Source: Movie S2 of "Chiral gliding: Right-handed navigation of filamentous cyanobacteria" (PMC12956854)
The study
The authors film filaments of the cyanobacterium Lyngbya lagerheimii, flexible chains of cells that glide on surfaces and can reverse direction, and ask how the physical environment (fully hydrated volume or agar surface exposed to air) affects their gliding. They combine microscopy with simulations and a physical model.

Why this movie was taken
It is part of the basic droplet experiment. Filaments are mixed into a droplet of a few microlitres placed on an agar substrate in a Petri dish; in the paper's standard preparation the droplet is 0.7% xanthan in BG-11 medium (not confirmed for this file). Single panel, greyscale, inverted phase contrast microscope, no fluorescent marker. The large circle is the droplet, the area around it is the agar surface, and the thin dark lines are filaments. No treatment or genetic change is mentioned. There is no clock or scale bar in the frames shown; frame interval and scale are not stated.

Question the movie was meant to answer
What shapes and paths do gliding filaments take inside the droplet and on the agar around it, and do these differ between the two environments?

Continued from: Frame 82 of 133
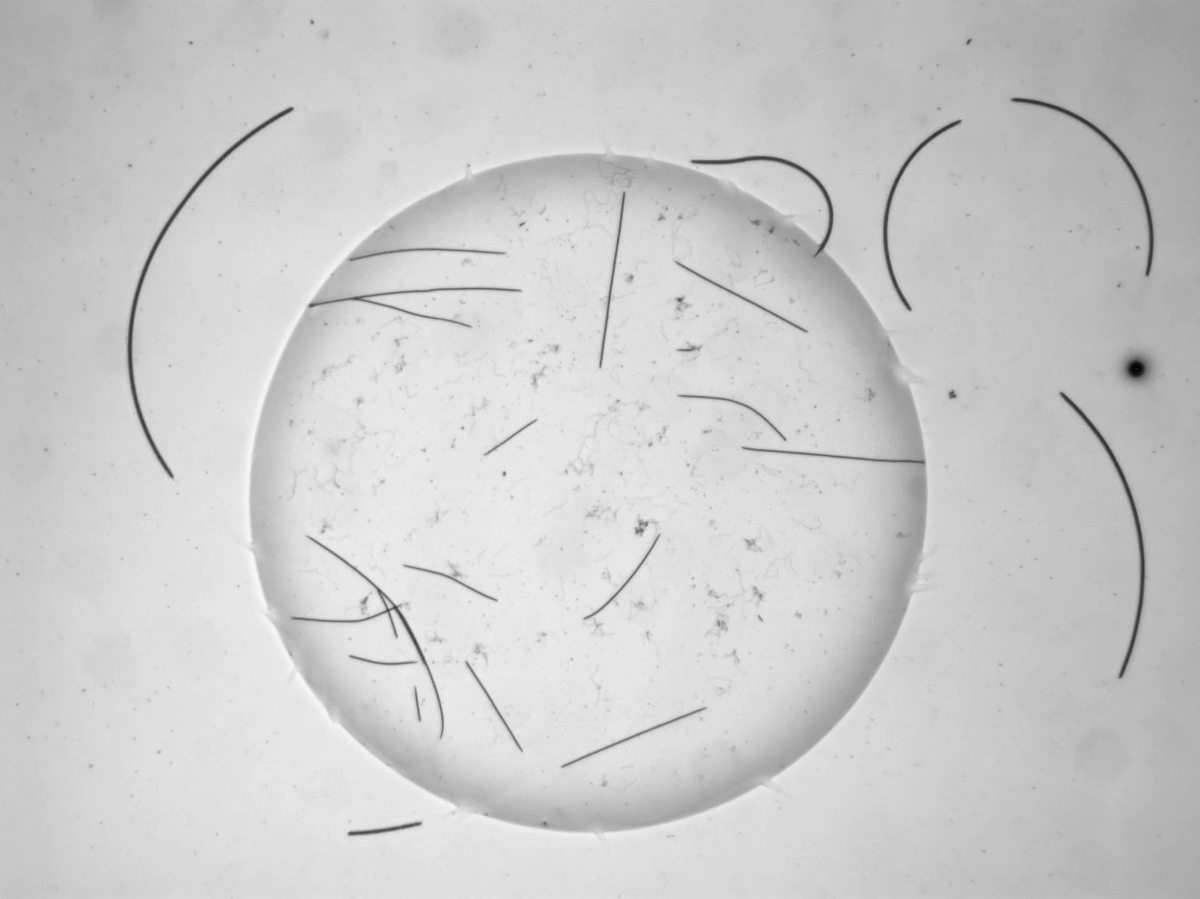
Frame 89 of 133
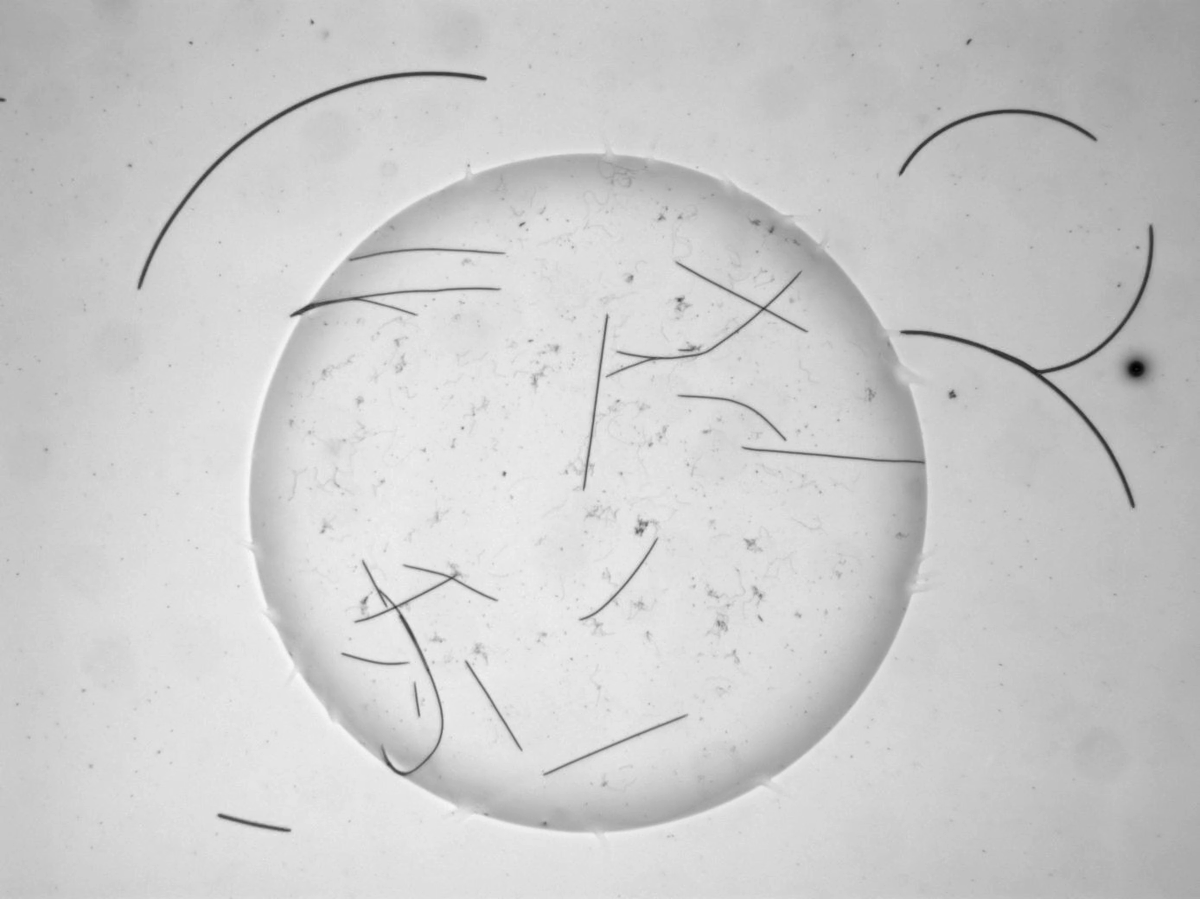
Filaments on the agar are pairing when their paths meet, as expected if the water film pulls neighbours together. The upper-right leader curves clockwise into the side of the filament returning from the bottom, and its tip turns along that body instead of crossing it. A wetted track could also steer it. The returner keeps turning counterclockwise and reaches the right rim near the old crossing, which supports route-retracing. The other outside filaments, including the short escapee, turn clockwise.

The top filament shows release again: it slides in without slowing and sheds its tight S, then bends mildly, perhaps against debris.

At the rim, outcomes diverge. The right-hand filament stays stalled. The upright one pauses just short of the top edge, then reverses. Probably the former coil slows sharply at the lower-left rim, where its front hooks clockwise inside, suggesting that the edge helped wind its first loop. Two on the left emerge slowly together, perhaps sharing one opening.

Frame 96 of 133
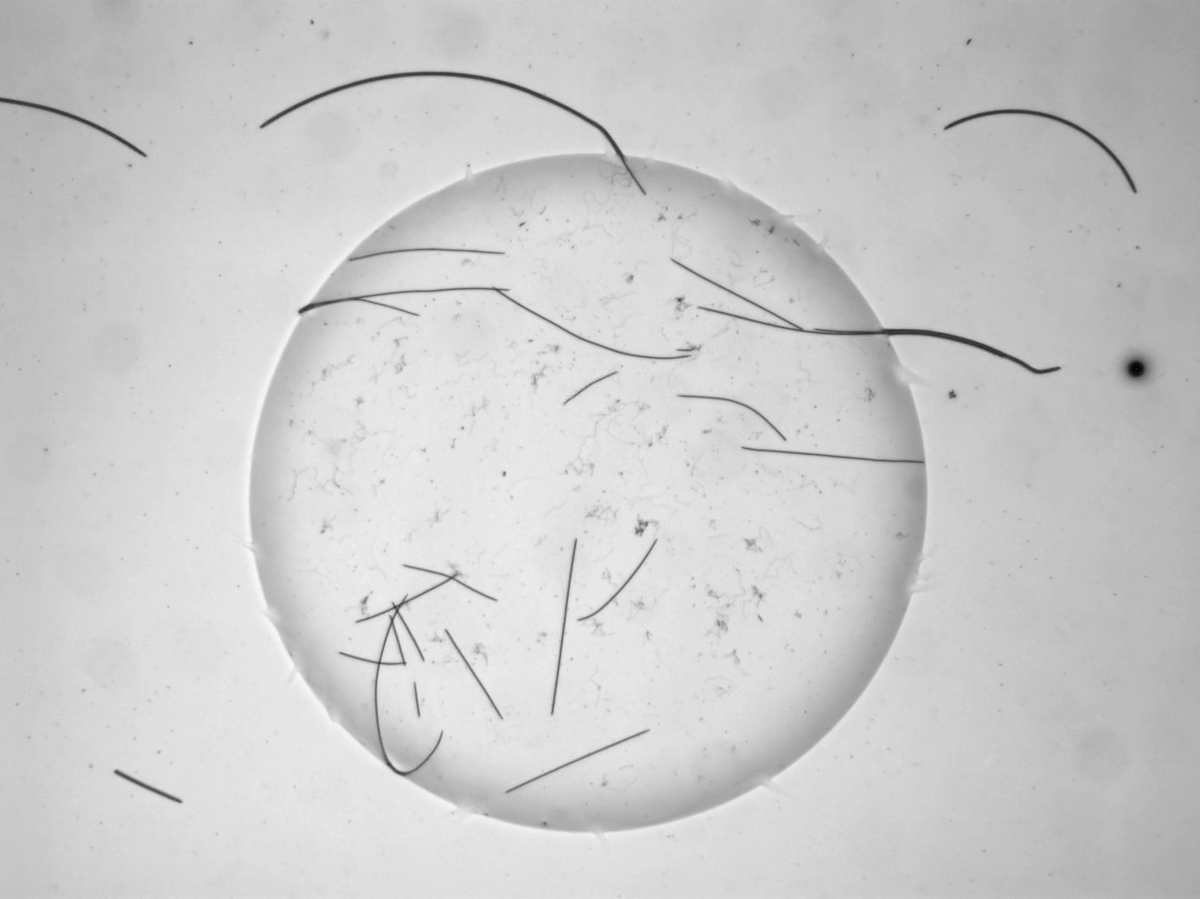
Paired filaments on the agar now share an entry as well as a route. The returner slides into the droplet at the right rim without slowing, gaining about a quarter in speed once in liquid, and the filament that joined its side follows along the same line, its tip now just inside and not yet free. Its tail still slides round the sharp junction bend, so the agar film probably holds the body against sideways slip.

The long upper-left filament comes home clockwise at steady speed. Its wide arc meets the arc of an earlier leaver near the top rim; it then runs along that path, turning sharply inward to enter by the same crossing. A track is therefore the likely guide, though a meniscus around the droplet could add to the pull. The upper-right filament pauses and backs along its arc, another reversal without edge contact.

In liquid, the upright filament glides straight at similar speed. The former coil moves again, its body following the hook its front made at the rim, which supports edge-induced winding; the thick part of its body was partly a short neighbour, now separate. At the rim, the right-hand filament stays stalled, and the left pair has slipped back slightly.

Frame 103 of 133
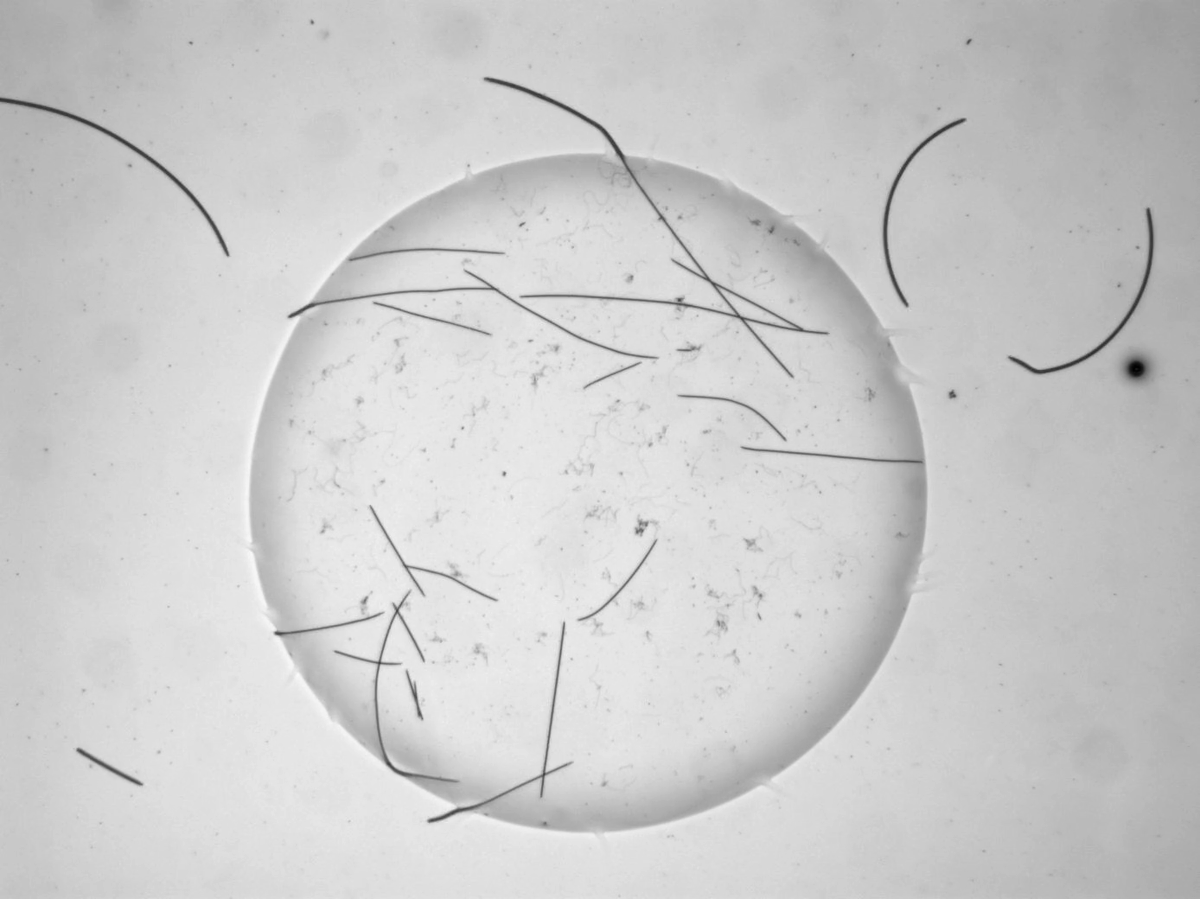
Capillary pairing on the agar holds filaments side by side without locking them end to end. At the right rim the returner glides wholly into the droplet, while its partner, whose tip was already inside, reverses and slides out past it. That partner's new leading end turns counterclockwise, as does the backing upper-right filament. Both appear to retrace old arcs, consistent with wetted tracks, while the long filament re-entering view at upper left keeps the clockwise bias.

Reversals are now common in both habitats. The upright filament meets the bottom rim head-on, stops and backs away, having also reversed at or near the top edge. These repeated turnarounds strengthen the link to edge contact, but the short lower-left escapee reverses far out on agar. The former coil draws its tail into its hook, then reverses; the new front takes a flatter course along the rim, again showing no attachment to its old path in liquid.

The top returner enters steadily and straightens. A bottom filament creeps to the margin, then speeds up as it emerges, while the right-hand one stays stalled.

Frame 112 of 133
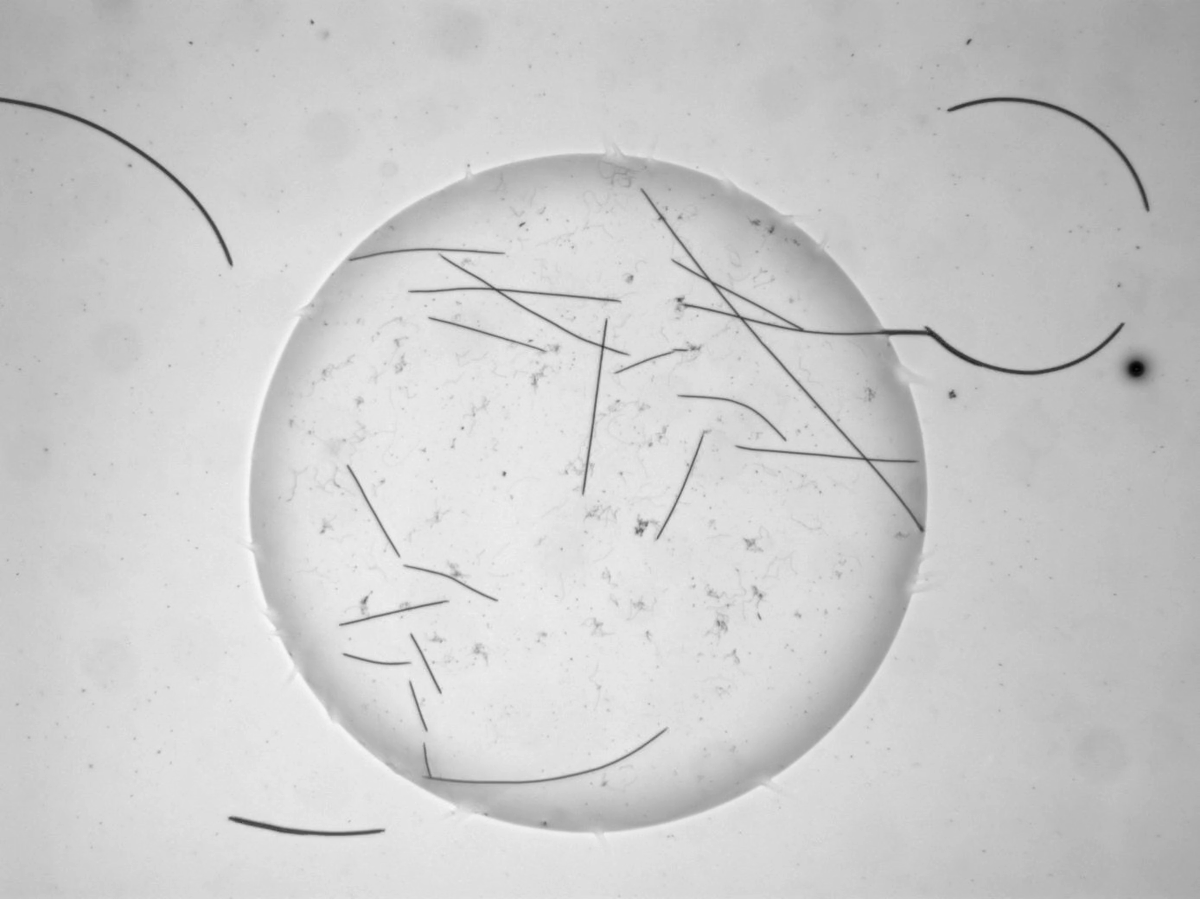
The returner again shows how agar and neighbours steer a filament. It reverses inside the droplet, exits by its old crossing without clear slowing, then turns clockwise along the side of the upper-right filament instead of crossing it. A disturbed margin probably eases exit, while the water film or a wetted track guides the turn. The upper-right filament and the former partner glide counterclockwise around nearly the same circle, consistent with retracing, though a bend retained in their bodies could contribute.

Pairing does not require a shared direction: the short escapee meets the newly escaped bottom filament head-on, and they slide alongside each other.

The edge still stops others. The long top filament enters and straightens, then stalls at the right rim; two left-hand filaments stop at the rim and glide back inward. The long upper-left filament advances clockwise, then reverses while still on agar. In liquid, the upright filament glides straight at steady speed, while the former coil's front follows the lower rim before veering inward.

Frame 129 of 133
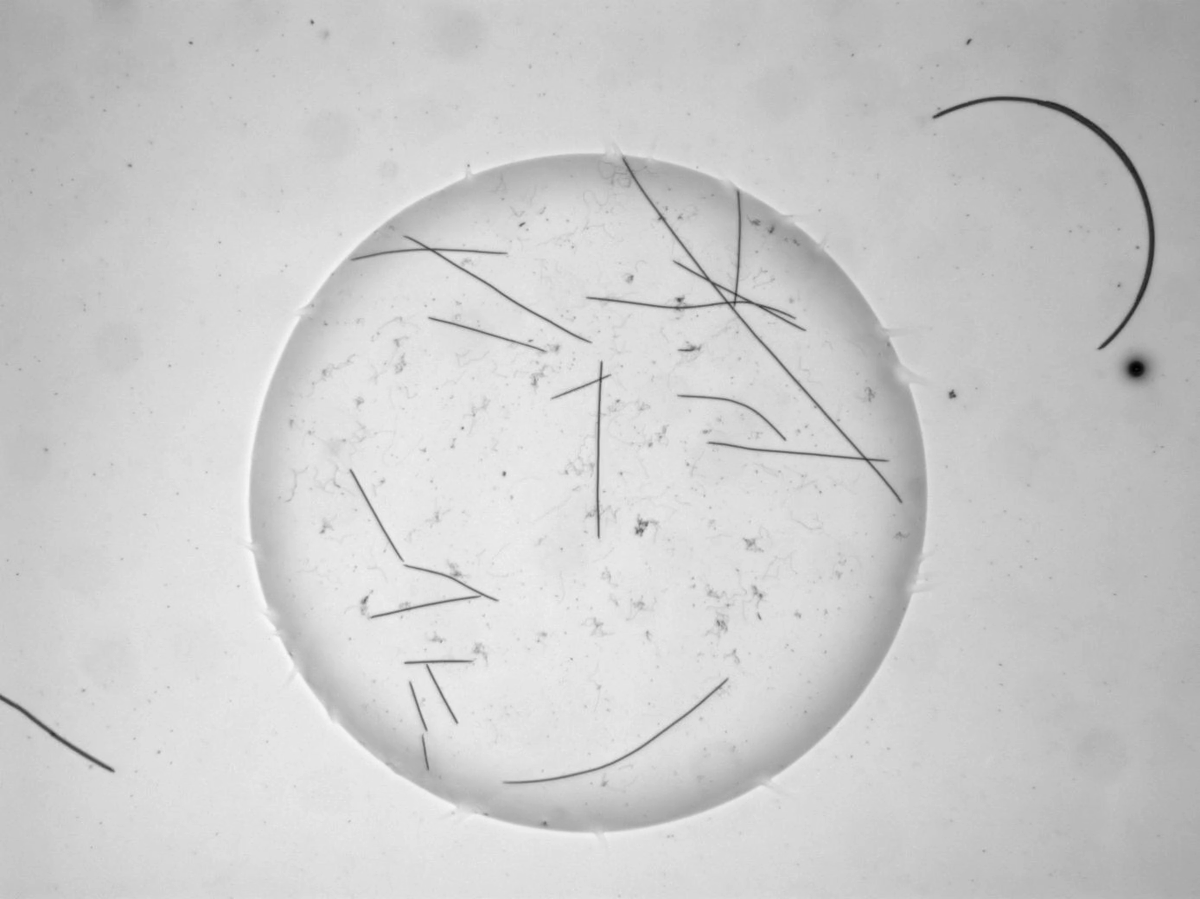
Opposing traffic on one agar circle shows that filaments held together can still slide past each other. The returner draws its tail out of the droplet without slowing, and follows the upper-right filament counterclockwise. Ahead of them, the former partner leaves the circle along the S-shaped path by which earlier filaments had come out, bending clockwise toward their crossing. It stalls just short of the rim, then reverses along its own arc and glides side by side past the oncoming pair. A wetted track probably guided the S, and the water film could hold passing filaments laterally while allowing axial sliding.

The stop short of the rim may reflect a surrounding meniscus, but edge contact is not essential: a filament entering view from the right reverses on open agar. The lower-left pair leaves together along a clockwise path, so one partner has probably reversed since their head-on meeting.

Inside, the upright filament stalls at the top rim and reverses, staying nearly straight. The long diagonal one backs off the right rim only to stall at the top, and the long-stalled right-hand filament finally withdraws. Such repeated stalls and turnarounds support the edge confining many filaments.

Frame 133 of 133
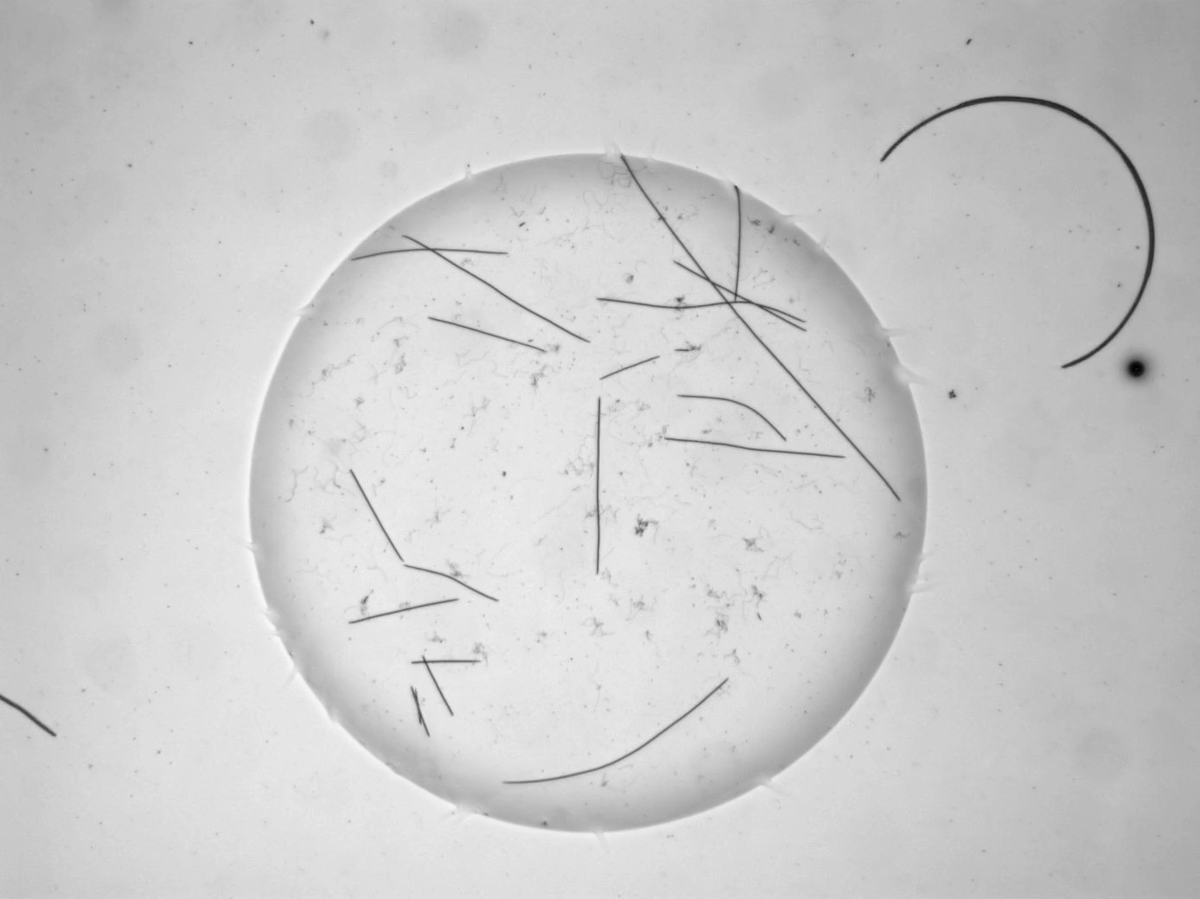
Filaments held together on the agar still slide independently, as expected if the water film holds them sideways but not lengthwise. In the upper-right bundle, the front keeps advancing counterclockwise with a follower behind it. At the other end a tail first withdraws, then a tip emerges clockwise, probably the former partner. That tip continues the clockwise bias, while the opposing filaments probably follow an old track. At the lower left, the pair continues away over the agar.

Inside, the upright filament glides downward, slows and rests near the middle, far from any edge, so even this regular shuttler can stop without contact. The right-hand filament withdraws steadily from the rim and a short central one speeds up, whereas the long diagonal filament and a short one at the upper right remain stalled at the margin.

The movie thus ends with mostly straight or gently bent bodies in the droplet and near-circular arcs on the agar. Some long-idle filaments in liquid keep their bends, so environment alone does not set shape.

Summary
Lyngbya filaments glide lengthwise and can reverse, with each body largely following its leading end. No frame interval is given, so times are frame numbers. At frame 1 all visible filaments were in the droplet, some in bends probably left by mixing or earlier paths. By frames 6–16 tips slowed at the rim and some broke out, probably against surface tension. From frames 16–29 many escaped filaments curved clockwise as viewed, and several looped back. Re-entry was usually smooth, and bodies straightened in liquid while grouped filaments separated (frames 29–58). Others stalled at the rim, slid along it or reversed, though reversals also occurred far from any edge. From frame 40, some filaments on agar turned counterclockwise; the long counterclockwise runs that were checked lay on paths already used, which points to wetted or slimed tracks. By frames 89–133 filaments on agar followed or passed one another side by side. The movie ended with mostly straight or gently bent filaments inside and a bundled, near-circular arc outside.

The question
The movie answers partly, with a clear qualitative difference. In the droplet, moving filaments mostly follow straight or gently curved paths; on agar they commonly follow arcs, some nearly circular (frames 29, 89, 133). The best evidence is single filaments that straighten as they enter (frames 29–35, 46, 58) or bend as they leave (frame 64), since the same cells change shape with their surroundings. Exceptions include the interior coil near the edge (frames 23–58), wide agar paths and track-guided counterclockwise turns. Gliding on agar was somewhat slower in several filaments, by about 20–30% in two whose tips were followed across the rim, with much overlap between the habitats. The movie cannot establish the cause: capillary pressing, friction and water-film thickness were not measured, and this is one droplet. A companion movie of the same study helps: as its droplet dries away, filaments that had lain mostly straight bend into arcs and small circles within the old outline, so losing the liquid may be enough.

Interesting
First, filaments on uncrossed agar usually turn clockwise as viewed, which matches the right-handed turning named in the authors' caption. Filaments on used paths turn either way: one follower repeated its predecessor's S-bend and the circle after it exactly. This could combine chiral thrust, perhaps from rotation, with track memory. In a companion movie, surface marks move steadily across a gliding filament's width, so these filaments do rotate; how rotation would bend the path is not shown here. The bias is fairly certain, its cause is not. Comparing fresh with previously crossed agar, and marking cells on agar, would test it.

Second, filaments grouped on agar slide past each other, and groups separate in liquid (frames 35–58, 129). This suggests reversible capillary or track guidance instead of permanent adhesion; I am fairly confident of the behaviour. Flooding the agar should release groups if capillarity holds them, and slime staining would reveal shared tracks.

Third, filaments often reverse after head-on stalls at the rim (frames 52, 69, 103, 129), so cells might sense blocked motion. In another filamentous cyanobacterium, filaments reverse at the ends of their tracks, and a model with force-sensing cells reproduces this (PMC12286601). Confidence is low, because reversals also occur away from edges. Comparing reversal rates at rims, solid walls and open areas would test this.

